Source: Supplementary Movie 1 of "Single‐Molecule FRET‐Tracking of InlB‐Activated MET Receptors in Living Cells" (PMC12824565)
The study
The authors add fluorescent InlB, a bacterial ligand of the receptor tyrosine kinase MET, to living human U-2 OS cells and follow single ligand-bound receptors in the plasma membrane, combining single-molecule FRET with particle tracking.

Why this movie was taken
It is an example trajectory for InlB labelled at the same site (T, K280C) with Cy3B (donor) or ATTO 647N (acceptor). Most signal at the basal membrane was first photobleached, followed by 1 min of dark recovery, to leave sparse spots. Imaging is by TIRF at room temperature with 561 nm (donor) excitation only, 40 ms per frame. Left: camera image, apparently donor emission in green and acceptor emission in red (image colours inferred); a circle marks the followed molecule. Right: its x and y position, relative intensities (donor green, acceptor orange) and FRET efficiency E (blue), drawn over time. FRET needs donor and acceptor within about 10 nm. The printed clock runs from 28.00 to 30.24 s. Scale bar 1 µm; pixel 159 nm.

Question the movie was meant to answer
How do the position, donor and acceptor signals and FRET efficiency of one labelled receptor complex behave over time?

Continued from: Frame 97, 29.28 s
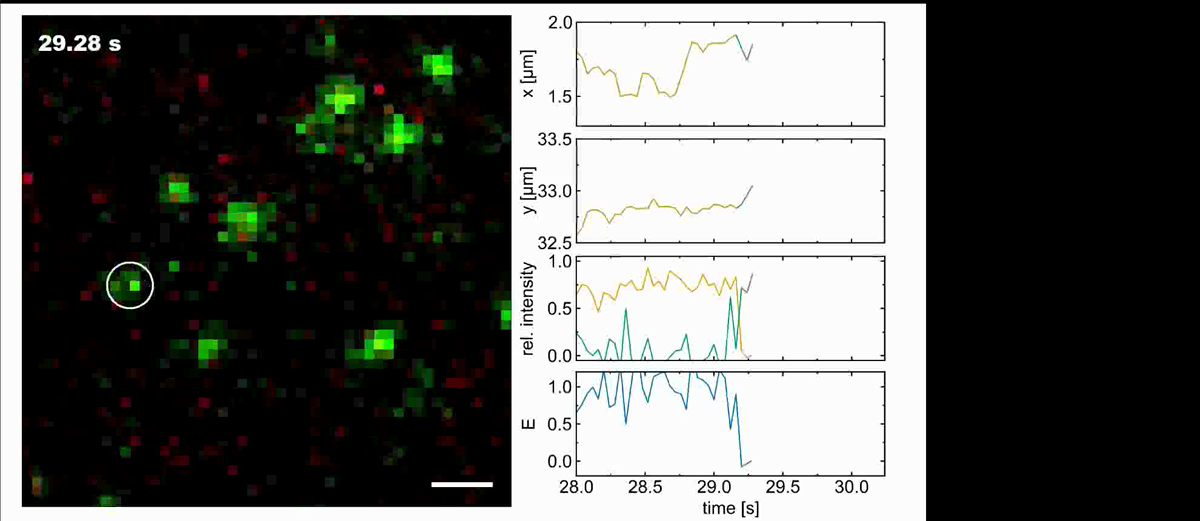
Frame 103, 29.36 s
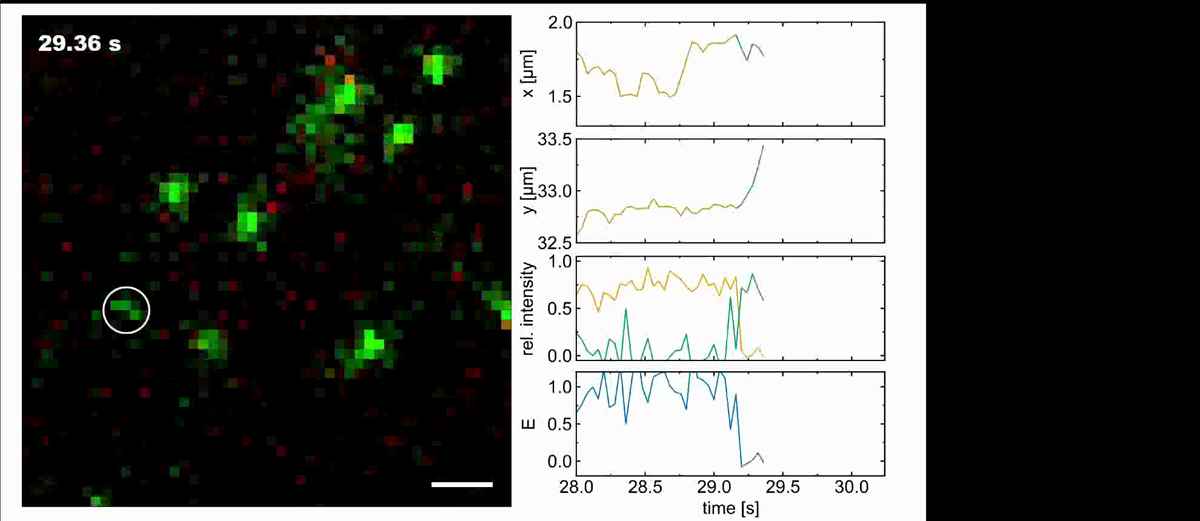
The InlB-bound complex moves faster and farther while staying donor-only, which makes separation of the dimer a somewhat more serious alternative to acceptor bleaching. From 29.28 to 29.36 s it takes two steps of about 0.2 µm along y, while x falls by only about 0.1 µm. It is now roughly 0.6 µm along y from its position at 29.16 s, after remaining within about 0.2 µm along y for most of the preceding second. A MET monomer freed from its partner, or from actin or endocytic contacts, could diffuse faster, but a few aligned steps of one molecule can still arise by chance.

ATTO 647N rises to only about 0.1 at 29.32 s and then returns to background; E follows the same small bump, within noise, so FRET has not resumed. Cy3B declines from nearly 0.9 to 0.6 without acceptor gain, so energy transfer does not explain its dimming; photon noise or blur during the faster movement could. Bleaching, a dark state and dissociation all remain possible.

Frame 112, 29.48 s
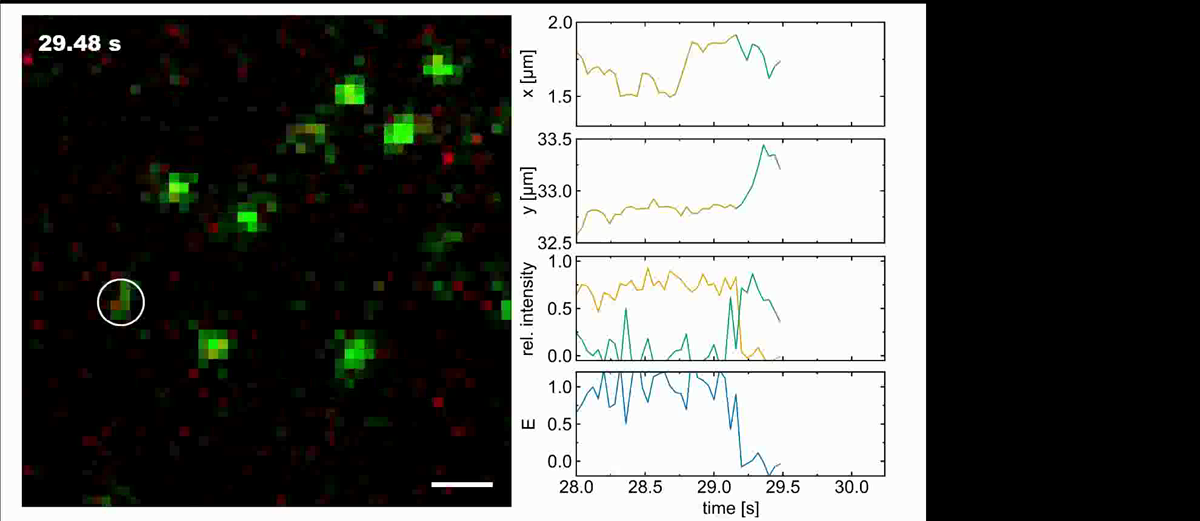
The InlB-bound complex is still donor-only and mobile, but its run in one direction has ended. It doubles back from about 33.45 to 33.2 µm along y, while x dips by about 0.15 µm and partly recovers. The reversal favours random diffusion over directed transport. Steps of roughly 0.1–0.2 µm are still often larger than those before FRET was lost, so a freed monomer remains possible.

ATTO 647N stays at background and E near or below zero. Cy3B nevertheless fades to about 0.35, less than half its peak. A single dye normally bleaches in one step, so this gradual decline suggests photon noise or perhaps membrane lifting slightly out of the evanescent field. Dimming continues through a smaller step at 29.44 s, weakening my motion-blur explanation.

Near the top, a diffuse Cy3B cloud about 1 µm wide spreads toward a lower neighbour at 29.44 s, then leaves only a faint patch. A fast-moving or loosely attached InlB could do this; the bright complexes beside it stay compact.

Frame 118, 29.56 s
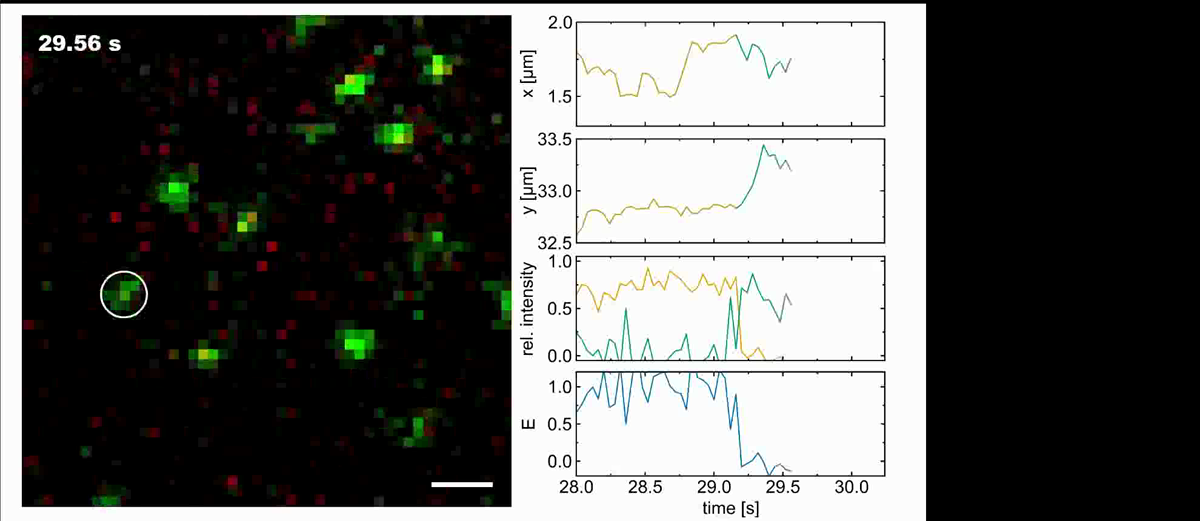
The InlB-bound complex stays donor-only, and its Cy3B recovers, so the ligand is neither leaving the membrane nor bleaching. Cy3B rebounds from about 0.35 to 0.65 at 29.52 s and is still above 0.5 at 29.56 s, while ATTO 647N stays at or below background and E near -0.1. The rebound weakens my suggestion that membrane lifting caused the earlier fade; noise or brief dye fluctuations are simpler. About 0.4 s without FRET makes acceptor bleaching more likely than a short blink, but does not exclude dimer separation.

The complex moves out and back in two steps of roughly 0.12 µm, ending within about 0.05 µm of its 29.48 s position. Steps this long occurred before FRET was lost, but they were not typical: the median was then about 0.05 µm. These two steps therefore neither establish nor dismiss a faster freed monomer.

Near the top, a Cy3B spot appears beside a bright complex at 29.52 s and is gone at 29.56 s, through blinking, rapid passage or brief InlB contact.

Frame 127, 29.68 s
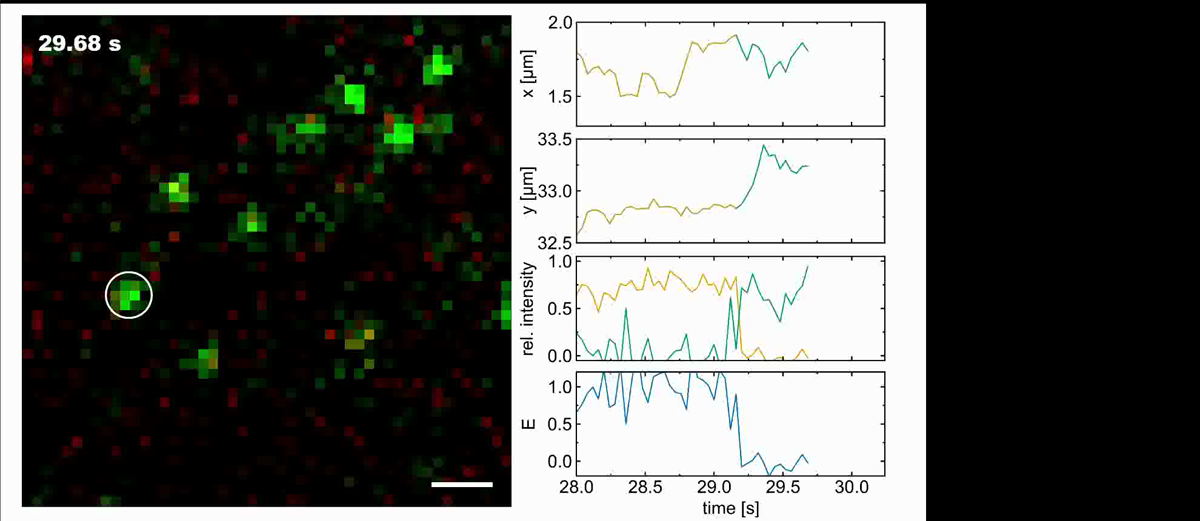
The InlB-bound complex remains donor-only and slows down, so its fast run after the loss of FRET was temporary. Its three steps from 29.56 to 29.68 s are only about 0.05–0.1 µm each, as small as many taken while FRET was present. This somewhat weakens the case for a faster freed monomer, but three steps are few, and a monomer could also slow by chance or through brief membrane contacts, so dimer separation is still possible.

Cy3B climbs from just over 0.5 to about 0.95, its highest value yet, so the donor is clearly still active and free of an energy acceptor. ATTO 647N rises only to about 0.1 at 29.64 s before returning to background, and E stays near zero. Nearly 0.5 s without FRET adds support for acceptor bleaching.

Below and beyond it, a bright Cy3B-labelled complex loses about half its light over two exposures and shows weak mixed donor and acceptor signal at 29.68 s. New energy transfer would do this, but total emission also falls, so donor fading plus acceptor-channel noise is more likely.

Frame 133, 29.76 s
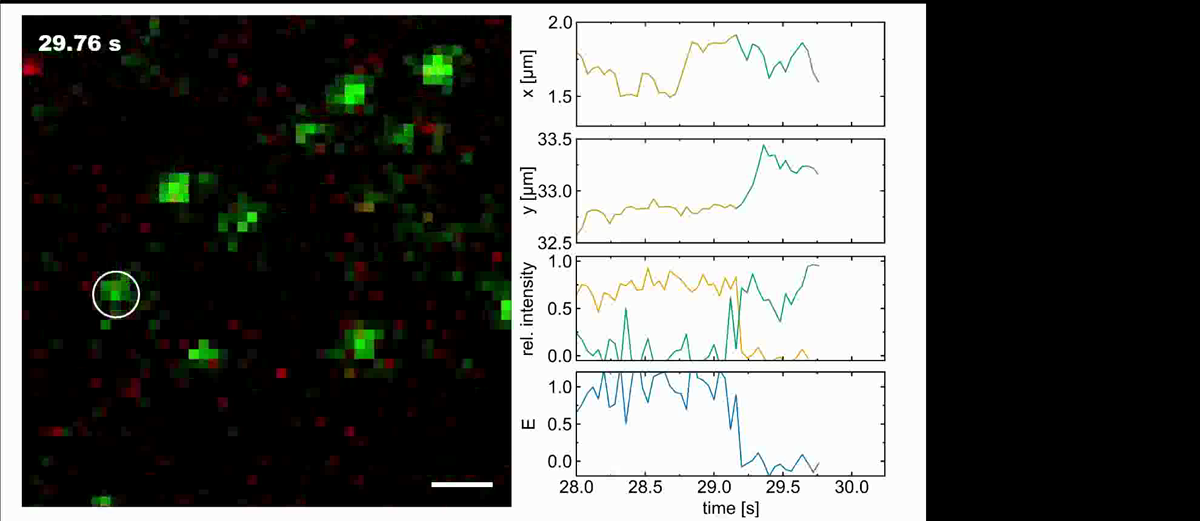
The InlB-bound complex starts moving farther again while staying donor-only, so the slowdown I noted by 29.68 s was brief. It steps about 0.15 µm along x and then a little under 0.1 µm the same way, while y falls by less than 0.1 µm. Alternating slow and fast stretches fit free diffusion and do not require repeated tethering and release.

Cy3B plateaus near 0.95 with E at or slightly below zero, so the donor remains active without transfer for over 0.5 s.

Near the top, one of the steadiest Cy3B-labelled complexes suddenly falls to about a third of its earlier light by 29.76 s, without gaining acceptor signal. Because it had stayed in place, loss or a dark state of one or more of several Cy3B dyes is the likely cause; in other work Cy3B-labelled InlB on MET bleached in two steps, as expected of dimers (PMC11531568). InlB release would look similar.

The lower neighbour with mixed signal brightens again, mainly through Cy3B, which argues against new energy transfer and against my suggestion of lasting donor fading. Between the upper complexes, diffuse Cy3B signal stretches toward a lower neighbour at 29.72 s and is largely gone one exposure later, consistent with fast-moving InlB.

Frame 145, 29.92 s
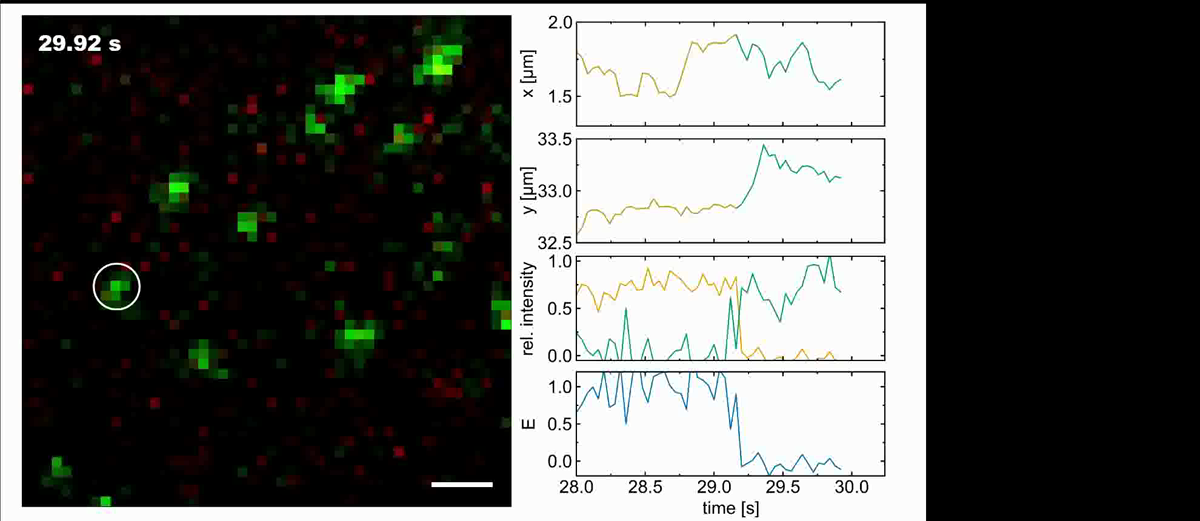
The InlB-bound complex stays donor-only and slows again, moving no more than about 0.1 µm per exposure from 29.76 to 29.92 s. It lingers near x 1.6 µm and y 33.1 µm, another short pause that random diffusion can explain without a tether.

Cy3B dips, peaks near 1.05 at 29.84 s and then falls to about 0.65, while ATTO 647N stays at background and E near zero. With no matching acceptor gain, these swings are not energy transfer but photon noise or dye brightness changes. Over 0.7 s without FRET further disfavours a short acceptor blink, leaving bleaching most likely and dimer separation possible.

Near the top, diffuse Cy3B signal bridges two complexes at 29.84–29.88 s and nearly doubles the light there, then resolves into separate spots, so mobile InlB probably passed between them without stable association. The complex that dimmed by 29.76 s stays dim, so its loss of Cy3B light was not a one-frame flicker. A Cy3B spot emerges in the lower corner by 29.88 s and brightens, perhaps new InlB binding, dye recovery or diffusion.

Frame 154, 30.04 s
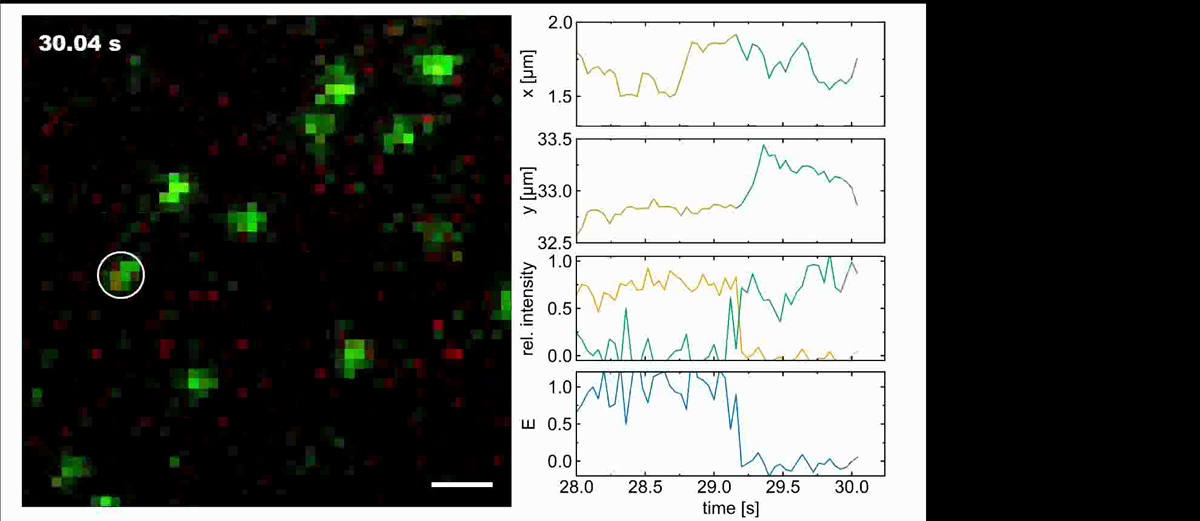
The InlB-bound complex stays donor-only but speeds up again. After two short moves it takes a step of about 0.2 µm by 30.04 s, reaching roughly x 1.75 µm and y 32.86 µm. That brings it back within the range of membrane it explored while FRET was present, so the earlier excursion along y was reversible wandering, as expected of diffusion, rather than transport or permanent escape.

Cy3B recovers from about 0.65 to 1.0 and then eases to nearly 0.9, so its last drop was again a fluctuation in an active dye. The circled spot shows some acceptor-channel pixels at 30.00 and 30.04 s, but the measured ATTO 647N signal reaches only about 0.05 and E barely exceeds zero, so there is no sign of re-pairing or acceptor recovery. More than 0.8 s without FRET still favours bleaching, without excluding dimer separation.

Near the top, one Cy3B-labelled complex all but vanishes at 30.00 s and returns in place by 30.04 s, which fits dye blinking better than InlB unbinding and rebinding.

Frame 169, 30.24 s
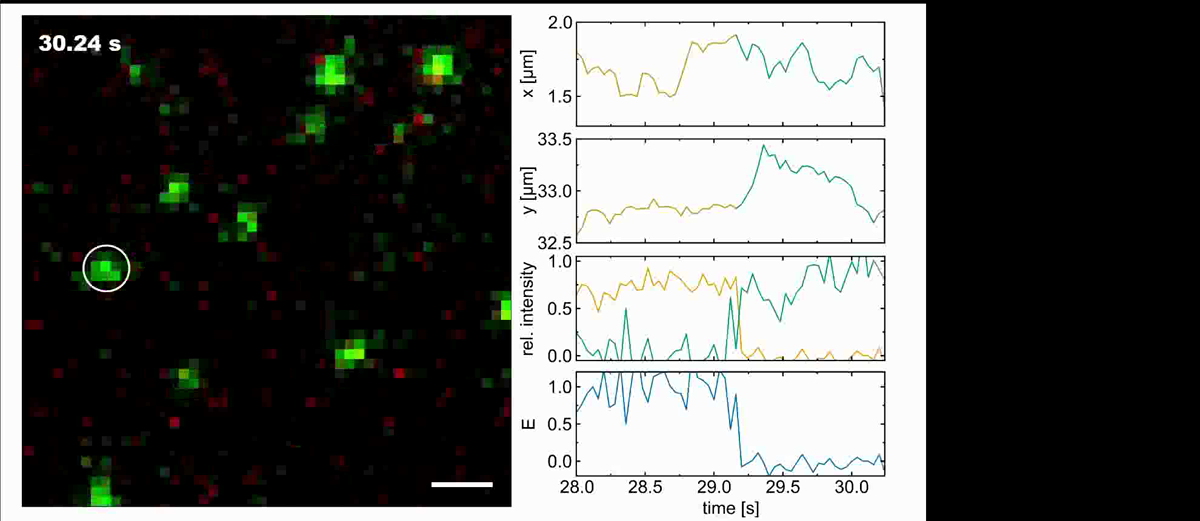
The InlB-bound complex ends the movie still donor-only and mobile, more than 1 s after it lost FRET. It drifts by about 0.1 µm or less per exposure until 30.20 s, then steps about 0.25 µm along x to roughly 1.45 µm, its longest step. Steps have averaged about 0.11 µm since FRET was lost, against 0.07 µm before. That increase would suit a monomer freed from its partner or from a membrane contact, but it comes partly from the early run along y, and this single track cannot establish a change in mobility.

Cy3B fluctuates between about 0.8 and just above 1, while ATTO 647N shows only a small bump, to about 0.1, at 30.20 s and E stays near zero. The donor-labelled ligand therefore remained at the membrane without detectable re-pairing. The single switch near 29.2 s is best explained by acceptor bleaching; a long dark state or dimer separation remains possible.

Near the top, one Cy3B-labelled complex that had flickered back spreads out at 30.20 s and is nearly gone by 30.24 s, through movement within the exposure, dye loss or InlB departure.

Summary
MET is a receptor tyrosine kinase, and the *Listeria* protein InlB engages it. In other work, two MET:InlB units pair into a 2:2 complex, which is thought to bring the kinases together. Here transfer from Cy3B to ATTO 647N reports two ligands within about 10 nm, so the followed spot was probably a MET dimer carrying one of each dye. From 28.00 to 29.16 s the pair moved through the membrane together: ATTO 647N stayed near 0.5–0.9, Cy3B mostly near background, and E was high but noisy, compatible with the average of 0.90 (about 4.4 nm) reported for this label pair on living cells (PMC11531568). The pair paused near x 1.5 µm, then ran to about 1.9 µm by 28.84–29.16 s. At 29.20 s transfer stopped within one exposure, ATTO 647N falling as Cy3B rose. The donor-labelled ligand remained in the membrane, travelled about 0.6 µm along y by 29.36 s, wandered back and was still detected at 30.24 s. FRET did not return. Acceptor bleaching is the simplest cause; a long dark state or dimer separation remains possible.

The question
The movie answers the descriptive question clearly for this one complex. The position trace shows irregular movement, compatible with random diffusion, before and after FRET loss. ATTO 647N dominates through 29.16 s (frames 28.00 and 28.56 s). Frame 29.20 s shows the opposite change in the two dyes and E falling to about zero; frames 29.56 and 30.24 s show that the donor-only state lasts. The opposite change is strong evidence that the earlier acceptor light came from FRET.

It answers only partly what this means for the receptor. Noise, including E above 1, hides small geometry changes. Donor-only excitation cannot separate acceptor bleaching from dissociation, and one track cannot establish diffusion type, dimer lifetime or signalling.

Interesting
First, the complex moved faster after FRET loss: steps averaged 0.07 µm before and 0.11 µm after, including 0.6 µm along y within 0.2 s. Two of the study's three other example tracks (Supplementary Movies 2 and 4) also became more mobile on losing FRET; the third did not. A freed MET monomer or release from a tether could do this, and in HeLa cells InlB-bound MET diffuses more slowly than resting MET (PMC5586345). Confidence is low to moderate: the tracks are few and chosen, bleaching alone should not change mobility, and in Movie 4 FRET also vanished briefly and returned. Alternating direct acceptor excitation would show whether ATTO 647N survived, and many tracks aligned to FRET loss would test the change.

Second, several Cy3B-labelled neighbours stayed in place within about 0.05 µm, including one that appeared at 28.56 s, while others moved or appeared as brief diffuse clouds. The difference is clear; its cause is not. InlB-bound MET has a large immobile fraction, attributed partly to actin (PMC5586345). Sticking to glass is less likely, because blocking the InlB site on MET left no background signal (PMC11531568). Clathrin co-imaging and actin disruption would help.

Third, E fell briefly to about 0.5 at 28.36 s and 0.4 at 29.12 s, the latter just before FRET loss. Brief loosening is possible but unlikely, because ATTO 647N barely dimmed. Faster imaging and comparison with fixed cells or a rigid dual-labelled control would test it.

